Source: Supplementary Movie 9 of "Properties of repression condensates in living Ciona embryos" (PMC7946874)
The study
The authors electroporate fertilised eggs of the sea squirt Ciona with plasmids so that ectodermal cells make fluorescent fusion proteins from about the 110-cell stage, driven by the Sox1/2/3 enhancer. They film how the transcriptional repressor Hes.a is distributed in living nuclei and how its puncta behave over time.

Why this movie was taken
It belongs to a set of close-up movies of pairs of Hes.a puncta: wild-type protein, wild-type protein in embryos treated with latrunculin A (which disrupts actin), and, here, a mutant with two substitutions (E22V, R28C) in the bHLH domain that eliminate DNA binding. The mutant is fused to the fluorescent protein mNeongreen, shown here in greyscale; brighter means more fusion protein. No drug treatment is mentioned for this movie. It is a single small field, a maximum intensity projection of confocal images (Airyscan), 20 frames. No clock or scale bar is visible in the frames supplied, and the frame interval and scale are not stated for this movie.

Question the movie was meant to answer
How do two neighbouring puncta of the DNA-binding mutant behave over time, in position, shape, size and brightness, and in relation to each other?

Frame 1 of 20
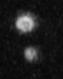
Hes.a is a Hairy-family repressor: its bHLH domain dimerises and contacts DNA, and in this family a C-terminal motif recruits the co-repressor Groucho to silence target genes. In living Ciona ectodermal nuclei, the fusion protein concentrates into puncta, which probably form through multivalent contacts among Hes.a, its partners and, for the wild type, chromatin. The E22V/R28C mutant removes the DNA contact, so this movie asks how two puncta behave without that tether. If protein-protein contacts suffice and the bodies are liquid, they might drift, round up, exchange material or fuse on meeting.

At the start, the mutant has already condensed, so DNA binding is not required for a punctum to exist. Two separate bodies hold most of the visible mNeongreen fusion, while the surrounding nucleoplasm, whose boundary lies outside the field, is nearly dark. The larger, nearly round body is brighter; the smaller is dimmer and less regular. No bridge is visible across the gap, which is wider than the smaller punctum. The larger body's rim outshines its centre, perhaps because the mutant is depleted inside, though image processing could exaggerate this. Roundness fits surface tension, but one frame cannot establish fluidity.

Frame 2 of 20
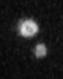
The two mutant condensates are moving independently of each other as well as wandering. The larger moves by a little under a third of its diameter toward where its partner had been, while the smaller moves by about four-fifths of its own width almost at right angles to that, so a shared drift of the nucleus or embryo cannot explain both. Together these moves bring them closer: the gap is now narrower than the smaller punctum, and the line joining them has turned by about 20 degrees. Pure translation or rotation in the image plane cannot shorten that distance, but a nucleus tilting in depth could in a projection. Independent motion through the nucleoplasm, as expected of bodies without a DNA tether, is therefore the simplest reading, though not proven.

The larger body keeps its round outline and dim centre, making a real depleted core somewhat more likely. The smaller has become squarer and more even, either from deformation or from movement during scanning. Neither brightness changes clearly, and no bridge joins them, so there is no sign yet of fusion or net transfer of protein.

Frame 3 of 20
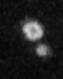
The two mutant condensates keep closing on each other, and the gap is now roughly half the smaller punctum's width. Most of this step comes from the larger body, which moves about a quarter of its diameter toward a nearly stationary partner. In free diffusion the smaller body should usually wander further, so some whole-nucleus movement may be added to both, with the smaller one's own motion offsetting it. Two successive approaches strengthen the case for relative motion, but chance drift, flow in the nucleoplasm and tilt in depth remain possible, and attraction is not shown.

The larger body looks slightly broader, with a lumpier, notched rim, while its dim core persists for a third frame, favouring real internal structure over noise. The smaller has gone from squarish back to rounder, as a deformable droplet would, although scanning distortion could also explain the earlier shape. The haze beside it lies away from its partner, and no bridge indicates fusion.

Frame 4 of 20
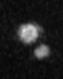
The approach has stalled, so the two earlier closing steps look more like random or passive motion than sustained attraction. The larger condensate again moves by a little under a quarter of its diameter while the smaller barely shifts, but this time it slides mostly past its partner. The line joining them swings by roughly 9 degrees and the gap stays about the same or opens slightly. Untethered wandering would do this, though rotation of the nucleus combined with drift could also turn the pair.

The larger body's dim core is shallower and less distinct, with a bright patch on the rim. Hes.a may be redistributing inside, but a different depth or motion blur could fill in the core, so a stable hollow is less certain than I suggested. A faint fringe lies where its edge used to be, probably from movement during the stack rather than shed protein. The smaller body looks broader and softer, perhaps for the same reason, and still shows no clear bridge.

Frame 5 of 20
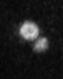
The approach has resumed and brought the mutant condensates almost into contact, so last frame's stall was only a pause. This time the smaller body does most of the moving, by more than half its width against about a tenth of the larger one's diameter, as expected if smaller droplets diffuse more freely. Both shift broadly the same way, so some nuclear drift is probably included. The line joining them keeps turning the same way as before, by another 8 or 9 degrees, but attraction, chance diffusion and tilt in depth all still fit.

Only a thin, dim seam separates them. The smaller body has become wedge-like and uneven, its near side lying along the larger one's rim; it may be deforming at a close encounter, though movement during scanning could also skew it. The larger body stays round, without bulging toward its partner, and neither clearly gains protein, so they have not coalesced. Its dim core is distinct again, making real internal structure more likely than I allowed last time.

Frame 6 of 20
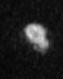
The two mutant condensates have made contact and appear to be starting to coalesce. The larger one has moved about a third of its diameter toward a partner that shifted much less, and a broad neck has replaced most of the dim seam. The neck is nearly as bright as the larger body, which now tapers into it, as expected if two liquid-like bodies join and surface tension widens the bridge. DNA binding would then not be needed for Hes.a bodies to merge. A maximum projection could also hide a gap between bodies overlapping in depth, so fusion needs them to stay joined and round up together.

The smaller body has become uneven: its joined side is brighter, while a faint lobe remains beyond a dark notch. Protein may be redistributing toward the neck, though movement during the stack could leave a similar remnant. The larger body's dim core persists, so the contents have not visibly mixed into one uniform droplet.

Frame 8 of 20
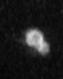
The two mutant condensates stay joined and travel as a unit, but they have not coalesced into one droplet. Both shift the same way, their centre-to-centre distance barely changes and the line joining them swings by only several degrees. Persistence over two more frames makes real adhesion more likely than a chance overlap in depth, though shared nuclear drift could also carry two unfused bodies together.

The waist has not filled in, and the smaller body keeps its own outline and dimmer far side. Fusion therefore looks stalled or slow, as if surface tension is weak against a viscous or partly gel-like interior, or a boundary still separates them. A bright ridge now runs from the larger body's rim along the junction, possibly Hes.a concentrated at the interface. The dim core persists, somewhat elongated, so contents still have not mixed evenly.

The smaller body's faint side lobe is gone and it is compact again, so the lobe I read as possible redistribution was more likely a motion remnant.

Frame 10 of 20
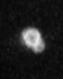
The joined mutant condensates are becoming more compact without mixing into one droplet. Their centres draw closer in both steps, by about a tenth of the larger body's diameter in all, and one flank of the waist has nearly smoothed out while the other stays notched. That fits slow coalescence, with surface tension working against a viscous interior. However, rotation or overlap in depth could also shorten the pair.

The larger body's rim now runs as an almost complete bright ring past the junction, so the earlier ridge may be its own rim seen beside its partner rather than Hes.a collecting at an interface. Its dim core blurred briefly and returned. The smaller body now also has a dim centre, hinting that both are shell-like, though processing could contribute. The larger body looks brighter and somewhat broader, but focus could cause this, so protein transfer is not shown.

The pair moved one way and then reversed together, which favours wandering or nuclear jostling over steady drift, and strengthens the case for adhesion.

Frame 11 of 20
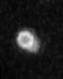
The smaller mutant condensate now looks spread against its partner's flank like a cap, so the pair may be gaining contact area without mixing. The remaining notch is shallower and the outline is closer to a teardrop, as expected if adhesion or surface tension draws soft bodies together. The pair also moves about a third of the larger body's diameter, and the line joining the two swings by roughly 10 degrees. The smaller body's softer, dimmer look and the faint haze along that flank could therefore be motion during the stack, or partial overlap in depth, rather than true spreading.

The larger body's rim is a complete, sharp ring that stays distinct along the junction, and its dim core is broader. A boundary between the two could explain this, but so could a fluid shell around a core poor in Hes.a. A rigid shell is less likely, because in the companion bleaching movie of this same mutant, bleached puncta brighten again within about eight seconds. The larger body is narrower and rounder again, so its earlier broadening was probably focus or blur, not uptake of protein. The smaller one's dim centre has disappeared, weakening my suggestion that it too is shell-like.

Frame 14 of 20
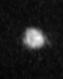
The two mutant condensates now look like a single body, so the slow coalescence may finally have gone through. The smaller one first stayed as a tapering cap, which swung part-way round its partner while the rim grew patchy along the junction. The notch then smoothed out, and in the last step the separate cap disappeared, leaving a compact, slightly angular outline. The body is only a little larger than the big condensate was, as expected if a much smaller volume is added to it.

The ring and dim core have nearly gone, and the brightest Hes.a lies to one side, near the former junction. The contents would then be rearranging but not yet evenly mixed, and a lasting boundary between the two becomes less likely.

However, the last change is abrupt and coincides with a shift of about a third of the body's diameter. The smaller body may instead have swung above or below its partner, and motion could blur the ring. Against simple concealment, the summed signal stays close to that of the two separate puncta, whereas a body hidden in a maximum projection would add little. Fusion needs the single rounded shape to last.

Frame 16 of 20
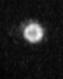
The two mutant condensates now behave as one droplet. The merged body was still broad and angular one frame ago and has since become nearly circular, with no cap or notch returning in three successive frames. This is the rounding I was waiting for, so fusion driven by surface tension is now the best reading, and it needs no DNA binding by Hes.a. Size and signal support it. Averaged over these two frames the droplet is about a tenth wider than the larger partner was before contact, close to what adding the smaller one's volume would give, and its summed signal matches both puncta together. A partner merely hidden behind it in the projection would leave the larger body's own width and signal.

The bright ring is back, so its loss at frame 14 was probably temporary rearrangement or motion blur, not the start of lasting mixing. A shell-like organisation may therefore re-form after fusion, though processing could exaggerate it. The narrowing since the last frame is within earlier fluctuations, so compaction is not shown. The droplet also jumps about a third of its diameter in the last step and remains mobile; the faint haze ahead of it is probably movement during the stack.

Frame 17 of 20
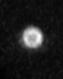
The merged mutant condensate remains a single body, with no cap, notch or second punctum returning after another move of about a quarter of its diameter. It also keeps the width and summed signal of the two partners combined, so true fusion is better supported than concealment in depth. The droplet shifts away from the side where the haze lay last time, so it is probably still being jostled or wandering, though movement of the whole nucleus could carry it too.

The outline stays nearly circular. Its softer trailing edge is better explained by motion during the stack than by growth or deformation. The haze now lies on a different side, which argues against a fixed, attached remnant of the smaller body.

The dim core and bright rim persist, and Hes.a remains most concentrated on the same flank. Its distribution is thus not yet even, perhaps because mixing is slow or because part of this flank sits better in focus.

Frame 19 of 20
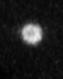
The merged mutant condensate stays one body, but its surface is not quite settled. A small bright knob of Hes.a appears on the rim beside the brighter flank while the droplet has hardly moved. One frame later it has sunk to a soft shoulder as the droplet shifts by a little under a fifth of its diameter. A soft droplet could briefly bulge this way and be pulled back by surface tension. The knob is much smaller than the original partner, and the droplet keeps its width and summed signal in both frames, so this is not the pair separating. A last unblended piece of the partner at the rim, or motion during the stack, could also produce it.

The outline ends lumpier, and the dim core is shallower and off-centre, with Hes.a still richest on the same side. Earlier shallowing of the core reversed, so lasting mixing is not shown.

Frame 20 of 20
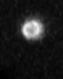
The mutant condensate ends as one compact, nearly round body, still moving, by a little over a fifth of its diameter in this step. It keeps the greater width and the combined signal it has had since the cap disappeared, so the two partners have most likely merged. Hes.a again forms a sharp, nearly complete ring around a broad dim core, so the shell-like organisation survives fusion. A fainter crescent lies outside the ring on the flank that had been brightest. It resembles the cap of frame 11 in place, so an incompletely blended remnant of the smaller body is possible. It is dimmer than that cap, however, and weaker fringes of this kind lay beside the larger body before the two ever touched, so movement during the stack could also leave it, although the crescent lies largely to the side of that path.

The ring's brightest patches now sit on roughly opposite sides, so the one-sided enrichment was not stable. Across the movie, mutant Hes.a bodies move, meet, stay together and round up into one larger body without DNA binding. Even mixing is not shown.

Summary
Hes.a is a transcriptional repressor that concentrates into nuclear puncta, probably through multivalent contacts among Hes.a and its partners. This mutant cannot bind DNA, yet two condensates exist from the start, in nearly dark nucleoplasm. No frame interval is given, so times are frame numbers. In frames 1–5 they wander, at first almost at right angles to each other, and close unevenly, with a stall at frame 4; nuclear drift or tilt may contribute. At frame 6 a broad neck joins them. Through frames 6–11 they travel together as an unequal doublet whose centres draw closer, and the smaller gradually becomes a cap on its partner. At frame 14 the cap disappears, and by frame 16 one nearly circular body remains, as expected if surface tension rounds up a viscous droplet. It stays single to the end, about a tenth wider than the larger punctum was and with the combined signal of both. A knob appears and softens in frames 18–19, and a faint crescent lies outside the ring at frame 20. Hes.a stays richer at the rim than in the core for most of the movie, so even mixing is never shown.

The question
The movie answers it largely. The two mutant puncta move, approach (frames 1–5), make contact (frame 6), stay together and become one compact body (frames 14–20), as the movie's own title, a fusion, says. The larger stays roughly round; the smaller changes from compact to wedge to cap. The final width is close to what adding the smaller volume predicts, and the summed signal is conserved; a partner merely hidden in the maximum projection would show neither. Fusion is therefore well supported, though a small unblended remnant is possible. In the companion movies, wild-type puncta crowd and even appear to touch, then part again without a lasting merger over 20 frames, whereas two wild-type puncta under latrunculin A merge within about two frames of touching. One example of each fits the idea that DNA binding, together with actin, hinders fusion. Simulations of nucleoli likewise find that attachment to chromatin hinders coalescence (PMC8613291).

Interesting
First, the condensate has a bright rim and a core roughly a fifth to a quarter dimmer, before contact and after fusion. Hes.a may coat a core of other material, or the body may be hollow. I am moderately confident, because processing can exaggerate rings. Unprocessed z-stacks, a second tag, and co-imaging of Groucho, RNA and DNA would test it.

Second, the doublet persists for about eight frames before becoming compact, and its ring stays distinct along the junction at frame 11. A viscous interior or a surface barrier could slow fusion. A solid gel is less likely, because bleached puncta of this mutant brighten again within about eight seconds in the companion movie, although exchange with the nucleoplasm does not measure viscosity directly. Confidence is low to moderate without a time scale here. Fast volumetric imaging of many fusions, and half-bleaching one condensate, would measure relaxation and mixing.

Third, the knob and crescent in frames 18–20 could be surface fluctuations or remnants of the smaller partner. Confidence is low, because motion can mimic both. Photoconverting one punctum before contact would reveal where its protein goes.

